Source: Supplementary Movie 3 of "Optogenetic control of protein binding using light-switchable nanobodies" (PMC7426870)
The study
The authors insert the blue-light-sensitive AsLOV2 domain into nanobodies (small antibody-derived binding proteins) and test whether blue light alters their binding to target proteins, in cells and in vitro.

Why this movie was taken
It tests whether one such nanobody can be coupled to cell signalling. A live NIH3T3 mouse fibroblast expresses three constructs: the anti-mCherry nanobody variant LaM8-GG15 fused to the catalytic domain of SOS, which activates Ras and then Erk when at the membrane (not shown); membrane-anchored mCherry, the nanobody's target (not shown); and ErkKTR-iRFP, the only channel shown, in greyscale. ErkKTR is an Erk activity reporter: it leaves the nucleus for the cytosol when phosphorylated by active Erk. Cells were kept in serum-free medium. Blue light (450 nm) is switched on and off; a blue box at lower left marks when it is on. One panel, one frame every 30 s. The timer is hh:mm, running from 00:00 to 00:39 (the written description says 80 min). Scale bar 10 µm.

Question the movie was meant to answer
Does the distribution of the Erk reporter between nucleus and cytosol change when blue light is switched on or off, and if so, in which direction and how quickly?

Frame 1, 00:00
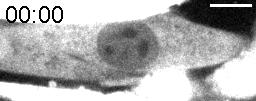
This fibroblast carries a synthetic switch at the top of the Ras–Erk pathway. The LaM8-GG15 nanobody brings the SOS catalytic domain to membrane-anchored mCherry, where SOS can load Ras with GTP and drive Raf, MEK and then Erk. Neither the nanobody nor mCherry is shown, so Erk activity is read downstream through ErkKTR-iRFP. Phosphorylation by Erk favours the reporter's nuclear export over its import; when Erk activity falls and phosphatases take over, the reporter returns to the nucleus. The experiment asks whether blue light, acting on the AsLOV2 insert, changes nanobody binding enough to alter this signalling.

The cell begins with Erk apparently active: ErkKTR is depleted from the rounded nucleus and more abundant in the cytosol on both sides. The darker patches within the nucleus are probably nucleoli, which exclude the reporter. No blue box is present, so this is the dark state. Since serum is absent, the activity probably comes from SOS held at the membrane by the nanobody in the dark, though one frame cannot rule out other Erk inputs. If so, light that weakens binding should send the reporter into the nucleus. Adjacent saturated areas are probably cells expressing more reporter, and cannot be scored at this contrast.

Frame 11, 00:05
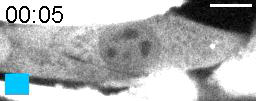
Erk activity is falling in this fibroblast after the blue light came on by 00:01, and ErkKTR is returning to the nucleus. The nucleus stays clearly depleted of reporter through about 00:02, begins to fill at 00:03–00:04, and by 00:05 its nucleoplasm approaches the level of the cytosol, which has dimmed slightly, so the nuclear edge is fading. That opposing change favours redistribution over a general brightness shift. The dark patches stay dark as the nucleoplasm fills, which supports their being nucleoli.

The direction fits light weakening nanobody binding, so that SOS leaves the membrane and stops loading Ras, though neither step is visible here. The lag of about two minutes is probably the time for the cascade to run down: Ras hydrolyses its GTP, phosphatases inactivate MEK and Erk, and ErkKTR is dephosphorylated and imported. Reversal in the dark would strengthen the link to light over spontaneous Erk decline.

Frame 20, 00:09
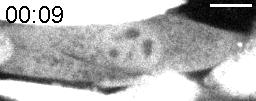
Erk activity has kept falling under blue light, far enough that import of ErkKTR now outweighs export. The nucleus was still visibly darker than the cytosol at 00:05. It matches the cytosol on the nucleolus-rich side at about 00:06–00:07 and the brighter perinuclear cytosol opposite at about 00:08; by 00:08–00:09 the nucleoplasm is the brighter compartment, most clearly on the nucleolus-rich side. The cytosol dims as the nucleus gains, so the reporter is relocating. The nucleoli brighten too but stay dimmer than the nucleoplasm.

Passing parity argues against simple equilibration across the nuclear envelope: kinase translocation reporters carry their own nuclear import and export signals (PMC11871455), so the dephosphorylated reporter is probably being actively imported. Organelles that displace reporter from the cytosol could exaggerate the excess. The nucleus is still gaining at 00:09, so about nine minutes after light onset the low-Erk distribution has not yet been reached.

The blue box has just gone at 00:09, so this nuclear enrichment is a product of the light period. If AsLOV2 relaxes and the nanobody rebinds mCherry, SOS should reactivate Erk and the nucleus should empty again.

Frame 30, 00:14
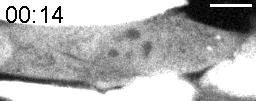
Erk is switching back on in this fibroblast now that it is in the dark, and ErkKTR is leaving the nucleus again. The response lags the light: with the blue box gone since 00:09, the nucleoplasm still gains contrast over the cytosol until about 00:11 and holds it through 00:12. The nucleus then begins to dim at 00:13, and by 00:14 it roughly matches the cytosol, its outline almost lost while the nucleoli remain darker.

The roughly 3–4 minute delay probably combines AsLOV2 relaxation, which has a time constant of about one minute in purified protein (PMC3867380), with nanobody rebinding, Ras reloading and reactivation of Raf, MEK and Erk. Part of it may be the reporter's own inertia: the light ended while the nucleus was still filling, so import would continue until rising export overtook it. From peak to parity takes about two minutes, and the nucleus is still losing reporter at 00:14, so redistribution is not complete.

This reversal argues against spontaneous Erk decline or light damage as the cause of the earlier nuclear filling, and supports dark binding and light-induced release of the nanobody. Net depletion below cytosolic level has yet to appear.

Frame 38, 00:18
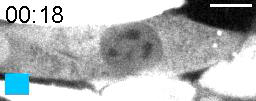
Erk has become active enough in the dark for export of ErkKTR to outpace import, restoring the nuclear depletion seen at the start. The nucleoplasm still matches the cytosol on the nucleolus-rich side through about 00:15, is faintly darker at 00:16, has a clear edge by 00:17 and is distinctly depleted at 00:18. The cytosol brightens over the same minutes, most of all the perinuclear part, so reporter export explains this better than a general loss of signal. The nucleus has now been emptying since 00:13 and has not stopped, so export takes at least five to six minutes to run its course.

Passing below parity supports active, phosphorylation-driven export, probably sustained by SOS recruited again to membrane mCherry. The nucleus reached parity with the cytosol as a whole about five minutes after the light went off, against six to seven minutes after it came on, so pathway shutdown and reactivation take broadly similar times here.

Blue light has only just returned at 00:18, so this depletion was produced by the dark period. If the switch is reusable, the nucleus should begin refilling after a similar lag.

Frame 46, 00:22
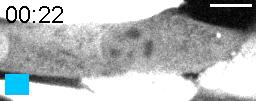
Erk is shutting down a second time, and ErkKTR is re-entering the nucleus, so the nanobody–SOS switch appears reusable in this fibroblast. After light returns at 00:18, the nucleus stays depleted, and at 00:19 its edge is if anything sharper, as though export driven by still-active Erk were finishing. Little changes until about 00:20. The nucleoplasm then lightens through 00:21, and by 00:22 it matches the cytosol on the nucleolus-rich side, while a faint edge remains toward the brighter perinuclear region. The nucleoli remain darker than the nucleoplasm.

The lag of about two minutes, followed by rapid filling, resembles the first light period, which suggests that the same steps limit the rate: probably SOS release, then decay of Ras-GTP and of active MEK and Erk, then reporter dephosphorylation and import. Repetition makes chance Erk fluctuation less likely. A direct effect of light on signalling is also unlikely to explain the direction: in the paper's companion movie of a cell with a different insertion variant, LaM8-AK74, fused to the same SOS domain, blue light empties the nucleus of ErkKTR instead. Nuclear enrichment above the perinuclear cytosol has not yet returned.

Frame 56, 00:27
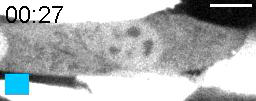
Low Erk activity now lets ErkKTR import win over export for a second time, and the nucleus ends this interval richer in reporter than the cytosol. On the nucleolus-rich side, where the two already matched, the nucleus is visibly brighter by about 00:24 and stands out clearly at 00:27. Toward the perinuclear cytosol its remaining edge is lost at about 00:24–00:25 and it becomes only slightly brighter by 00:27. The perinuclear cytosol dims until about 00:23 and then holds, while cytosol farther from the nucleus keeps dimming, so existing reporter is moving inward. The faint perinuclear boundary may mean that the cell is thicker there or that import is not finished.

Parity with the cytosol as a whole comes about five minutes after light onset, a little sooner than in the first light period, so the dark interval restored enough nanobody–SOS at the membrane for light to release it again. Beyond parity, however, the nucleus fills at only about half its earlier rate. Some Erk activity may be lingering this time, or the pathway may be adapting; one cell cannot say which. The nucleus is still gaining contrast at 00:27, with light on, so no plateau is evident.

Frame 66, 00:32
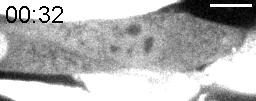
Erk is probably reactivating in the dark for a second time, and ErkKTR is leaving the nucleus. Import first finishes under light: the nucleus is brightest at about 00:28–00:29, and its edge now shows even toward the perinuclear cytosol, so the faint boundary there at 00:27 was at least partly unfinished import. Nuclear enrichment holds with little further gain to 00:30, a brief plateau consistent with low Erk activity. The blue box disappears late in 00:30, the nucleoplasm is fading by 00:31, and at 00:32 it is level with the perinuclear cytosol, which has brightened, though still brighter than the cytosol on the nucleolus-rich side. The nucleoli remain darker.

The response comes sooner than in the first dark period: the nucleus starts losing reporter within about a minute of light-off instead of after more than three, and in just over two minutes reaches the balance that took about five before. Once under way, it empties no faster, so the lag has shortened rather than export having sped up. One simple explanation is that import had already reached balance this time, whereas the first dark period began with the nucleus still filling. Incompletely decayed upstream activity or quicker nanobody–SOS rebinding could also contribute. Depletion below cytosolic level would confirm renewed Erk activity.

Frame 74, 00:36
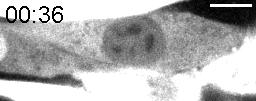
Erk is clearly active again in the dark, and phosphorylation-driven export has emptied the nucleus of ErkKTR for a second time. The nucleus is near parity with the cytosol at 00:32–00:33, shows an edge against the bright perinuclear cytosol at 00:34, is outlined on both sides by 00:35 and is distinctly depleted at 00:36. The cytosol brightens meanwhile, most of all beside the nucleus, so reporter is moving outward and a focal shift is an unlikely explanation.

Depletion becomes clear about five minutes after the light went off, against about eight in the first dark period. The descent itself, from enriched to depleted, takes nearly the same time in both, between four and five minutes, so the gain comes from the earlier start noted at 00:32. That fits a nucleus that had stopped filling before the light ended better than faster signalling, though residual upstream activity or quicker SOS recruitment cannot be excluded.

In the saturated neighbour below, a rounded patch falls out of saturation from about 00:34. It could be that cell's nucleus losing reporter, but no such patch appeared in the first dark period, and clipping prevents scoring it.

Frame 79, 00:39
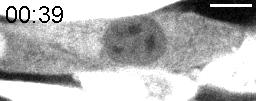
Erk stays active in the dark, and export of ErkKTR has nearly come into balance with import. The nucleus becomes slightly more depleted by about 00:37, then changes little to 00:39; its edge is sharp on both sides and the perinuclear cytosol remains bright. The nucleus-to-cytosol balance is almost exactly that of the first frame. With the blue box still absent, sustained SOS recruitment to membrane mCherry probably maintains this state, as it probably did the starting one. The nucleoli stay dimmer than the nucleoplasm by about the same proportion as before.

The neighbour's unsaturated patch deepens to about 00:37 and then partly refills, its centre bright again by 00:39, while this nucleus holds steady. It is therefore poor evidence for synchronous nuclear export.

Across two cycles, light drives the reporter into the nucleus and darkness drives it out, over several minutes each way. This supports light-weakened nanobody binding, although binding itself is unseen here. The paper's companion movies point the same way: the same LaM8-GG15 nanobody partly shifts from membrane to cell interior in blue light, and LaM8-AK74 fused to the same SOS domain gives the opposite reporter response. Light itself is thus unlikely to set the direction, though this remains a single cell.

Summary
In this fibroblast, a light-sensitive nanobody sets Ras–Erk activity, probably by holding SOS at membrane mCherry in the dark and releasing it in blue light. Only the last step is visible: active Erk promotes ErkKTR export, and low Erk activity lets import win. At 00:00, in the dark, the nucleus holds little more than half the reporter signal of the cytosol. Light comes on within the first minute; the nucleus begins to fill at about 00:03, matches the cytosol at about 00:07 and exceeds it by 00:08–00:09. In the dark from 00:09, it gains contrast until about 00:11, holds to 00:12, then empties, passing parity at 00:14 and becoming clearly depleted by 00:17–00:18. Light from 00:18 refills it from about 00:20: parity at 00:23–00:24, brightest at 00:28–00:30. With light off again late in 00:30, reporter leaves within about a minute, and the nucleus is depleted from 00:36 to 00:39, back at its starting balance. Opposite changes in the cytosol show relocation of reporter rather than bleaching or a general brightness change. Nucleoli stay dimmer than the nucleoplasm throughout.

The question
Yes, the distribution changes with light: ErkKTR enters the nucleus when light is on and leaves when it is off. Filling starts about two minutes after light onset both times; parity follows at six to seven minutes in the first light period and about five in the second, and clear enrichment at seven to eight. Emptying starts after about three minutes in the first dark period and within about one in the second; parity comes at five and just under three minutes, and clear depletion at about eight and five. The movie answers direction clearly: compare 00:00 with 00:09, and 00:09 with 00:18, then 00:29 with 00:36–00:39. The timer agrees with 79 frames at 30 s, so the 80-minute description probably does not fit this clip and the times can stand. Nanobody release is inferred, from one cell. The paper's companion movies support it: LaM8-GG15 partly leaves the membrane in blue light, and LaM8-AK74 on the same SOS domain gives the opposite reporter response, so light alone is unlikely to set the direction.

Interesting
The second reactivation starts sooner than the first, but once started the nucleus empties no faster. The nucleus had reached a plateau before the second light-off, whereas it was still filling at the first and went on gaining for two minutes. Reporter inertia alone might therefore explain the difference, without any change in SOS or Ras; confidence is moderate. Varying the light duration, while imaging SOS and an Erk FRET sensor with ErkKTR, would test this.

The second filling starts as promptly as the first but slows to about half the rate beyond parity, taking until 00:28–00:29 to reach the same enrichment. Residual Erk activity or adaptation of the pathway could explain it. Confidence in the difference is moderate and in its cause low. More cycles in more cells, with MEK inhibited as a floor, would test this.

A saturated neighbour closes the gap along this cell's lower border at about 00:18–00:21. It may be spreading, or this cell may be retracting as its Erk activity cycles. Confidence is low, because clipping exaggerates edges. A membrane marker, with and without MEK inhibition, would separate these.

